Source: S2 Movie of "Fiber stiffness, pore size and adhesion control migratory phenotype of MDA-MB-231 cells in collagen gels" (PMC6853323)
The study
The authors embed MDA-MB-231 cells, an invasive human breast cancer line, in porous 3D rat tail collagen I gels (1.85 mg/ml) whose fibre structure is varied by polymerisation temperature, and ask how the gel's properties relate to cell shape and migration.

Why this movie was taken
It is one of three example movies of individual cells in an LT gel (cooled on ice, then polymerised at room temperature), each illustrating one class of cell shape and behaviour. The caption mentions no TGF-β. Green is LifeAct, marking filamentous actin in the cell; red is fluorescently labelled collagen fibres. The colour assignment follows the paper's similar figure. Single panel: a tilted 3D view of a spinning disk confocal stack (63x objective, 37°C), with a time colour bar, apparently for the migration track. 50 frames; the printed clock runs from 0 to about 12 h 15 min, so about 15 min per frame (the methods state 20 min). Scale bar 20 µm.

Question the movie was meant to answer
What shape does this cell have over time, does it form protrusions, and does it change position relative to the collagen fibres?

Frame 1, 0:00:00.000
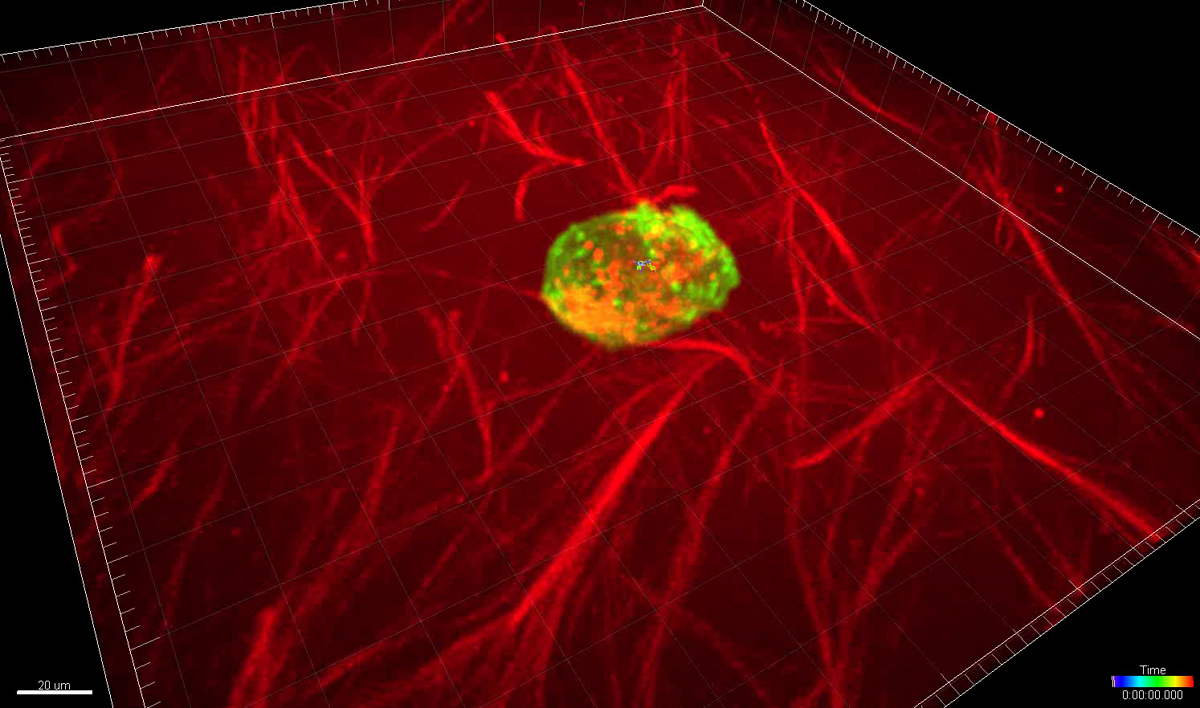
An MDA-MB-231 cell sits in a mesh of collagen I, where migration normally depends on actin and matrix working together. Actin polymerisation pushes out protrusions, integrins can couple them to fibres, and myosin II contraction pulls on those anchors and brings the cell body forward. Alternatively, a weakly adherent cell may stay round and use cortical contraction and blebs. In other work, collagen set at room temperature had longer fibres and larger pores than collagen set at 37°C (PMC8516896), so this gel probably offers long cables separated by open spaces. The experiment asks which shape and behaviour the cell adopts there.

At the start the cell is rounded to slightly oval, with no long protrusion. LifeAct outlines a cortical shell and is strongest along one edge, where small bumps could be ruffles, short protrusions or blebs; one frame cannot separate these. Thick collagen bundles run close to the cell. One curves along its underside, and a thinner fibre runs in along the neighbouring margin, where collagen-channel signal over the cell is densest. That patch could be collagen gathered or taken up at a contact, or simply fibres and puncta overlapping in projection; pulling is not yet shown. Discrete puncta over the rest of the body may be internalised collagen, though autofluorescence could look similar. The track drawn inside the cell is tightly clustered; if it covers the whole recording, net displacement will be small.

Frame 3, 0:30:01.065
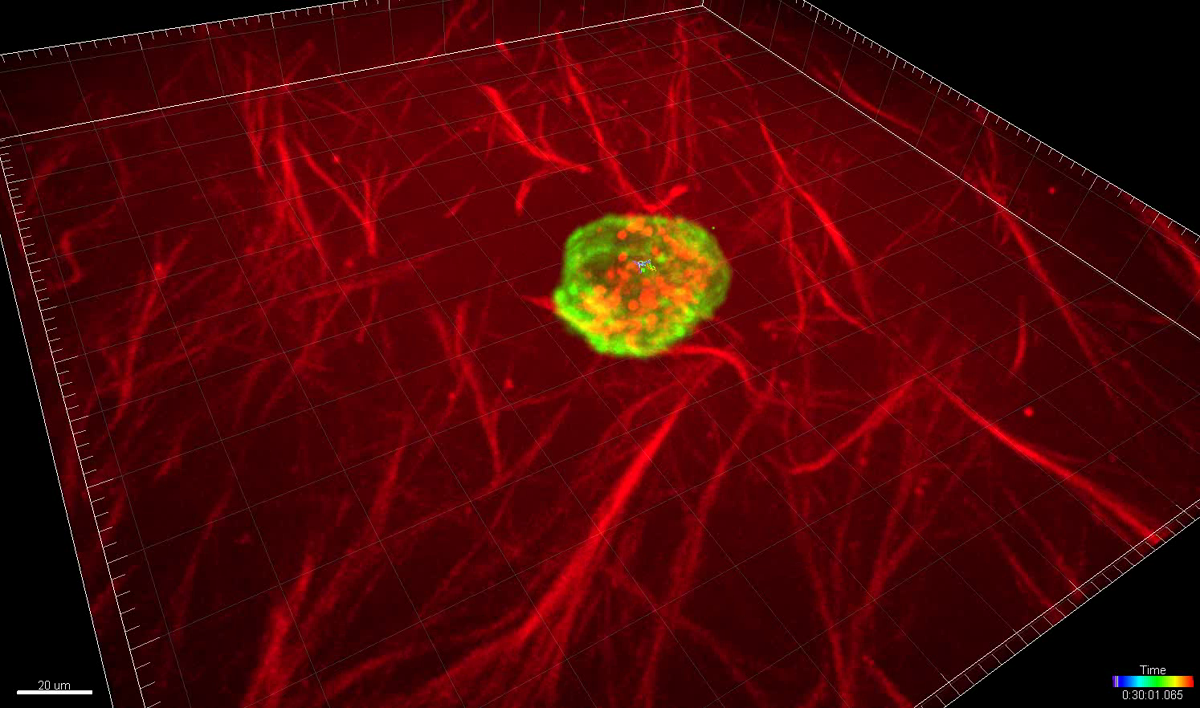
The cell is remodelling its cortex without going anywhere. It narrows from an oval, is briefly drawn out at one side at 15 minutes, and is nearly round by 30 minutes, still between the same bundles. LifeAct enrichment shifts from the edge facing the upper fibres to the opposite margin, where the border becomes thicker and bumpier. Actin assembly and myosin II tension probably vary around the cortex, with no front lasting long enough to drive migration. Blebs and ruffles remain possible, since either can come and go within one 15-minute interval.

A short collagen stub, the free part of the fibre along the lower margin, stands out more clearly where the cell has drawn in, so withdrawal may have exposed it. Fibres on both sides shift inward by a few micrometres, but distant ones move at least as much as near ones. Traction by one cell should fade with distance, so this favours gel settling or focal drift.

The dense collagen-channel patch at the fibre-lined margin loosens into separate round puncta, which rearrange yet stay within the cell outline. This strengthens the case for intracellular vesicles over overlying fibres, perhaps carrying material gathered at that margin; their contents remain uncertain.

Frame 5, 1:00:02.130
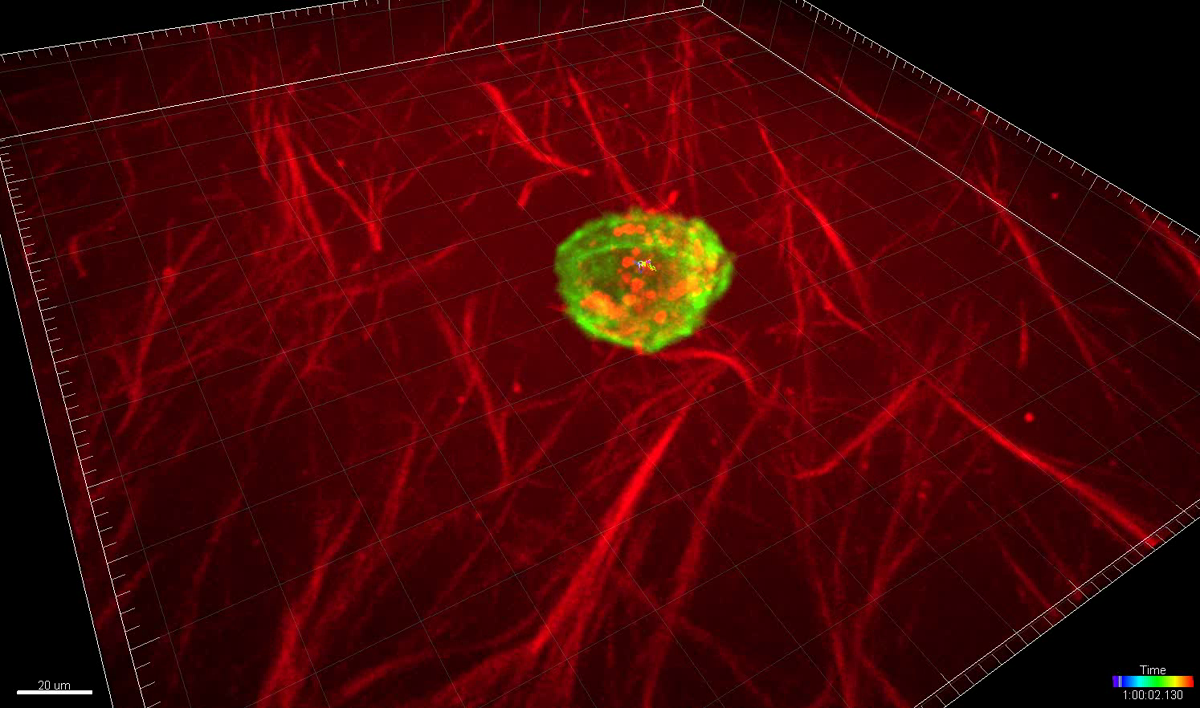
The cell keeps redistributing its cortical actin without committing to a front. The LifeAct-rich, bumpy margin of the previous interval thins and smooths. By 45 minutes the opposite side carries a brighter patch and a small pointed bump, and at one hour that side remains enriched but has grown no lasting protrusion. Local actin assembly and contraction probably rise and fall around the cortex, so no polarity lasts long enough for migration, and the body stays between the same bundles.

The puncta regroup around a region poor in both signals, bordered by a curved LifeAct band. That region is probably the nucleus, which would make the puncta perinuclear vesicles, though it is unlabelled.

The collagen stub beside the cell is less exposed, and a short hooked fibre at the far margin changes its visible shape, so contact or slight displacement is possible there. Remote fibres on one flank still shift as much as nearby ones, so the broader movement is still not evidence of traction.

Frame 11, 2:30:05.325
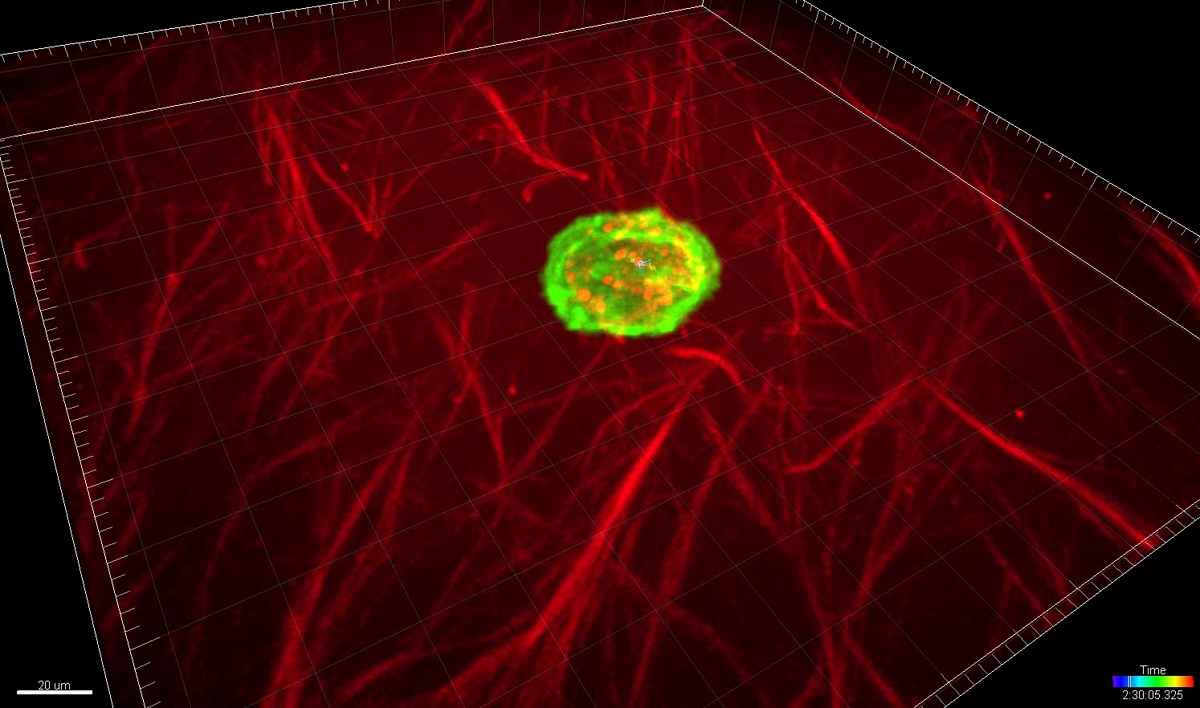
The cell is thickening its cortical actin and drawing in one side, still without polarising. LifeAct climbs from about 1:15, and from 1:45 to 2:00 the rim grows visibly brighter and broader, on nearly every margin except the one already enriched in the last note, so the cortex becomes more uniform. The collagen signal does not brighten alongside it, which favours real F-actin accumulation over a display change, although a shift in cell depth or rising reporter level could contribute. A contractile, myosin-loaded cortex would probably hold the cell in this rounded shape, but myosin is not labelled.

A gap opens between the cell and the curved bundle for two reasons. The margin withdraws by a few micrometres, and at 1:45 the bundle's near end, which until 1:30 reached a short fibre hook beneath the cell, is no longer visible there. The rest of the bundle keeps its curve and does not follow the cell. A broken or released contact would fit, but several fibres far from the cell also drop out of view early in the recording, so a change in imaged depth is at least as likely. A thin fibre still meets that margin, so contact elsewhere is possible. The slight sideways shift of the body is largely shared by distant fibres and is not convincing migration.

The puncta become smaller and more scattered, yet remain inside the cell, as trafficking vesicles would.

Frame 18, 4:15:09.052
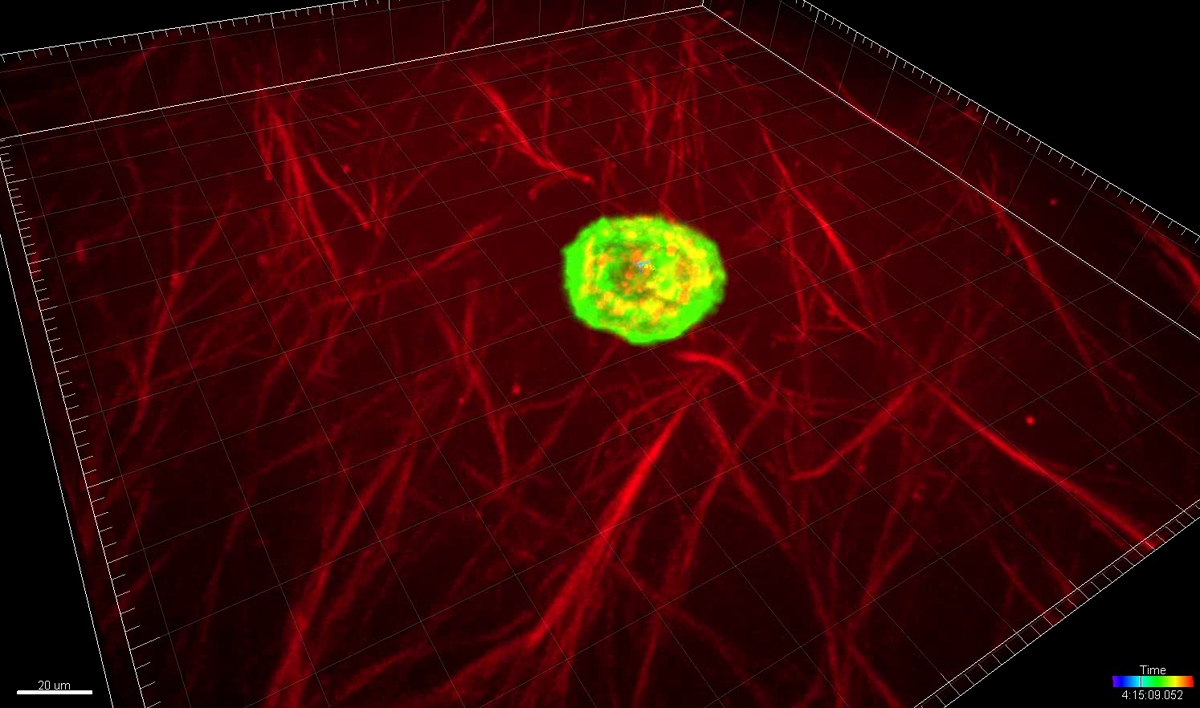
The cell continues to contract into a compact, actin-rich body instead of spreading along the fibres. The margin away from the enriched flank draws in by a few micrometres, shortening the cell's long axis, while the LifeAct rim becomes broad and nearly continuous. The outline turns briefly angular near 4:00, but no corner extends into a protrusion. This fits high cortical tension around the whole cell, with no weak or dominant side to become a front.

LifeAct also rises over the cell interior, first on one flank and by 4:15 around most of the LifeAct-poor region, which now looks much smaller. Actin thickening above or below the nucleus would explain this in a projected view; nuclear displacement or rotation is also possible. Many puncta now overlap LifeAct, which need not mean that actin coats them.

The curved bundle keeps its shape across a narrow gap, so no pulling is evident. Most of the small body shift reflects one-sided withdrawal plus drift shared with the fibres, not migration.

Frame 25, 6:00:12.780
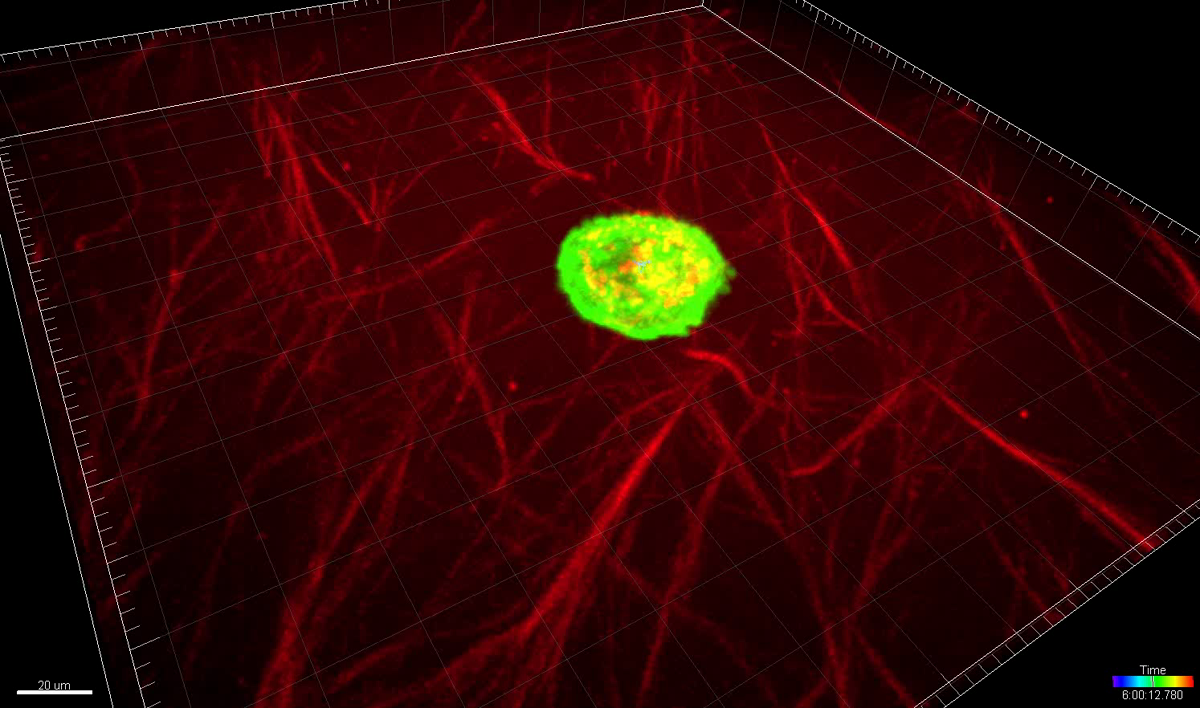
The cell now holds its compact, rounded state, with cortical tension and internal pressure probably near balance: the shrinkage of the last interval does not continue, and the broad LifeAct rim persists. A small knob appears on one flank at 5:30 and is gone by 5:45. Another, fainter in LifeAct, sits on the opposite flank at 6:00. Brief bulges at different sites fit blebs escaping a contractile cortex, and low actin is typical of a new bleb, but small ruffles remain possible at 15-minute sampling. Neither becomes a leading protrusion.

Inside, the LifeAct-poor region reappears clearly off-centre by 5:00, is largely masked at 5:45, then partly returns. Its apparent shrinkage in the last note was therefore not lasting. A nucleus shifting or rotating beneath changing actin could explain this. Both signals strengthen beside it, perhaps as vesicles cluster there, though overlap in projection could contribute.

The curved bundle remains separated and unbent by the cell, which still shows no convincing migration.

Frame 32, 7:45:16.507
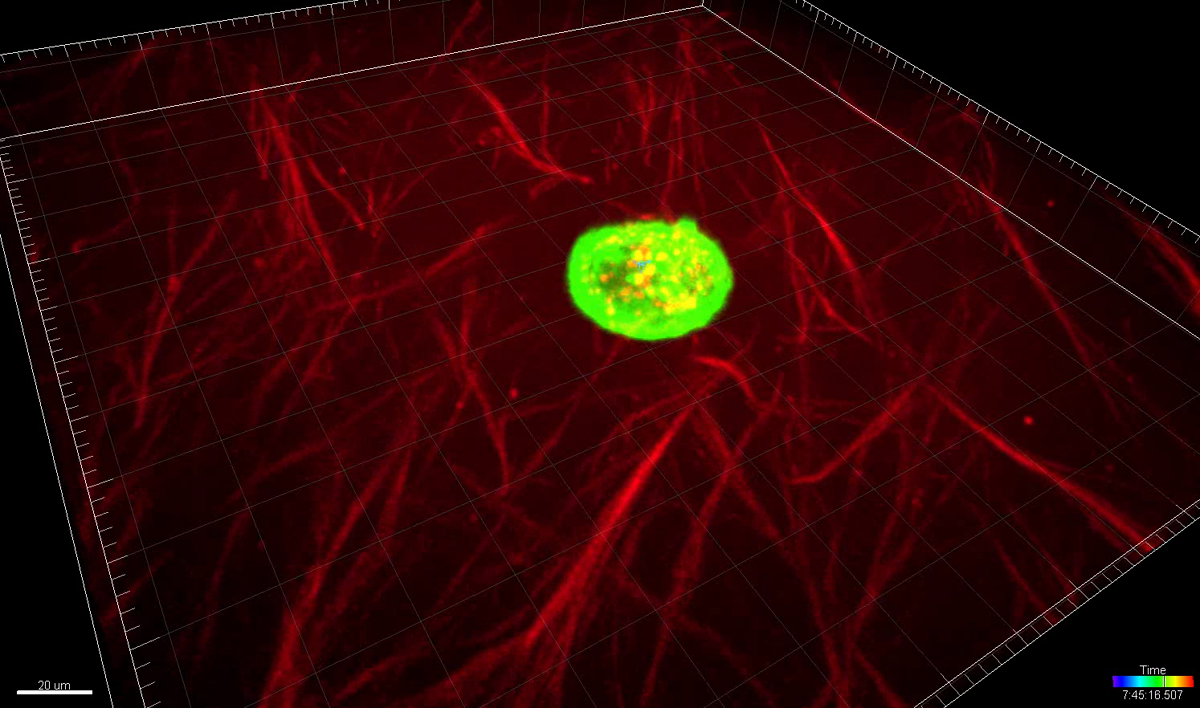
The cell makes a local attempt at protrusion, then returns to a smooth, actin-rich cortex. The faint knob seen at 6:00 becomes a distinct, LifeAct-positive point by 6:15, with a second bump beside it. It shrinks by 6:30, and that flank is smooth by 7:00. Single blebs usually last only a minute or two, so activity at one site across these frames weakens my earlier bleb reading: it could be a short actin-driven protrusion or repeated blebbing there. It probably failed to gain a stable anchor, though adhesions are unlabelled. At 7:45 a new small bump appears on the upper margin, right beside a collagen fibre that runs over the cell edge. Contact with that fibre could favour a protrusion there, although the overlap may exist only in projection.

LifeAct now reaches the top of the display range over about half the cell, so its apparent evenness between rim and interior cannot be read as an even actin distribution. The puncta look rounder and more discrete, as expected of vesicles being trafficked or merging. The LifeAct-poor, presumably nuclear region stays off-centre.

The curved bundle keeps its shape and its gap from the cell. The small body shift is largely shared with surrounding fibres, so neither pulling nor migration is evident.

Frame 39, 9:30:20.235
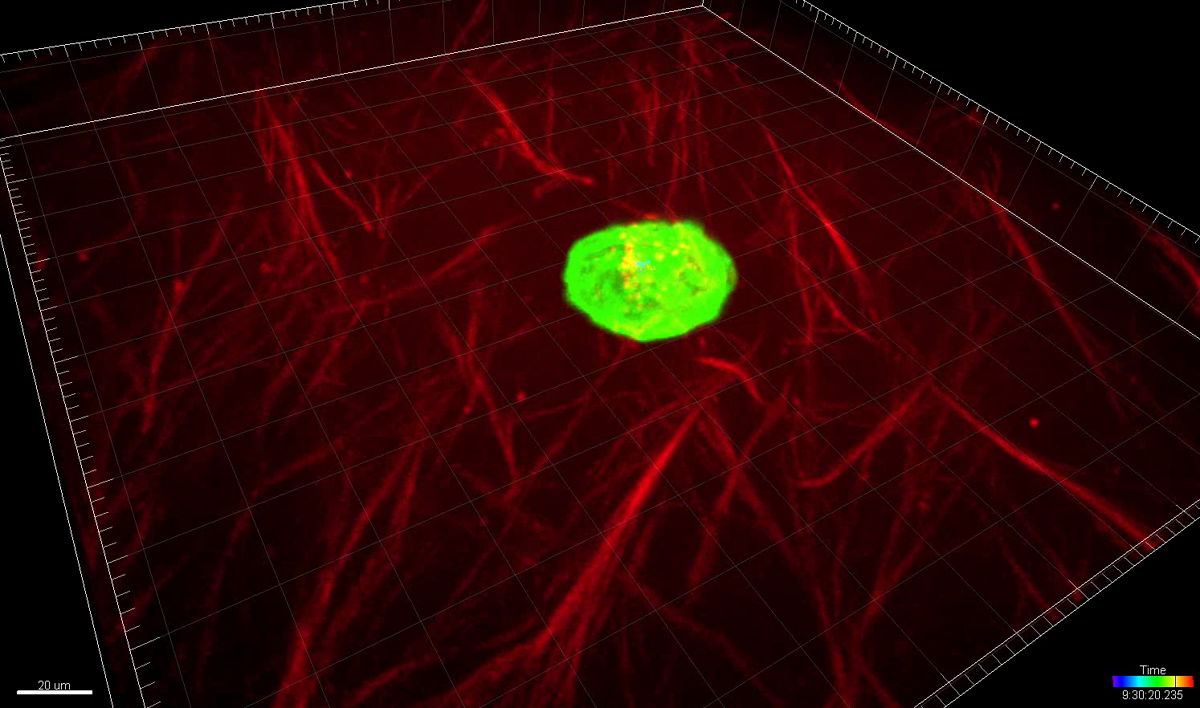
The cell stays in its rounded, contractile state while it loses much of its punctate collagen-channel signal. Puncta are scattered across the body at 7:45. From 8:30 they thin out toward the periphery, and those left concentrate beside the LifeAct-poor, presumably nuclear region, forming a short column by 9:30. Their contrast falls by nearly half over the interval while that of the surrounding fibres falls by only about 5%, so ordinary bleaching of the labelled collagen does not explain it. Transport of endosomes or lysosomes inward, with digestion or quenching of their contents, would fit. Breast cancer cells are known to take up collagen I and degrade it in lysosomes (PMC13358726), but secretion or bleaching of an autofluorescent content remains possible here. The LifeAct-poor region is clear at 9:00 and largely covered at 9:30, again suggesting changing actin above or below it.

The upper bump subsides to a shoulder by 8:15, then rises again at the same place, beside the crossing fibre, from about 9:00. A tiny LifeAct-positive speck holds its place just off that flank from 8:00 to 8:45 and is gone by 9:00. Its persistence argues against noise; it could be a shed fragment or the tip of a thin process.

Fibres on several sides drift by a micrometre or two while the cell hardly shifts. The curved bundle keeps its shape and gap, so there is still no evidence of pulling or active migration.

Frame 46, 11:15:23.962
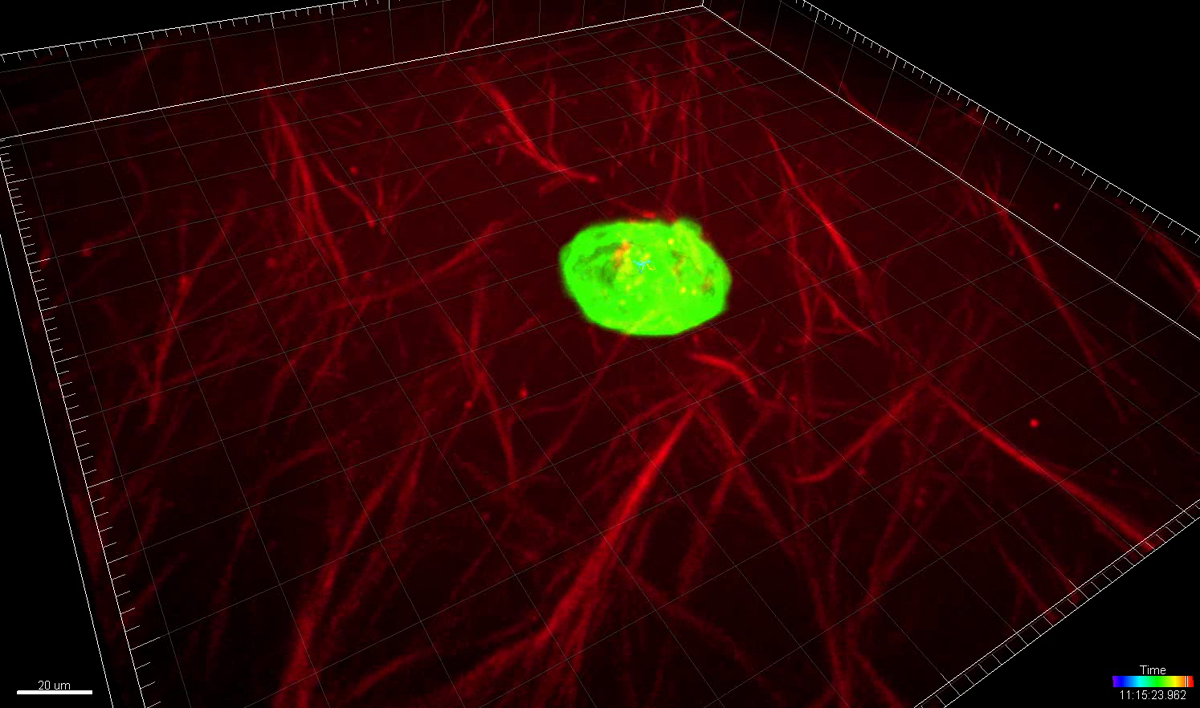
The cell keeps its rounded, contractile form while its cortex continues to make small bulges. A LifeAct-faint lobe on one flank, visible at 9:30 and 9:45, flattens by 10:30, when the body is briefly rounder; that flank is slightly pointed at 10:45 and blunt again by 11:00. The upper bump instead lasts through the whole interval, clearest from about 10:15, beside the fibre that runs over that part of the cell. Its lifetime of hours favours a small actin-supported protrusion, perhaps held at the fibre, or a site of repeated blebbing; it does not lengthen along the fibre. Two faint LifeAct-positive specks lie just off this flank at 10:30 only, as shed fragments or parts of a thin process might.

The puncta beside the presumed nucleus loosen around 10:00, then regroup as a brighter cluster by 10:30, while others persist near the opposite flank and lower margin. The inward clustering is therefore partly reversible, as vesicle shuttling would be. The total punctate signal still declines, more slowly than before and again faster than the fibres fade. The LifeAct-poor region, largely masked at 10:30, is clear again by 11:00.

The cell and curved bundle shift together by about a micrometre, with their gap maintained, consistent with drift rather than pulling or migration.

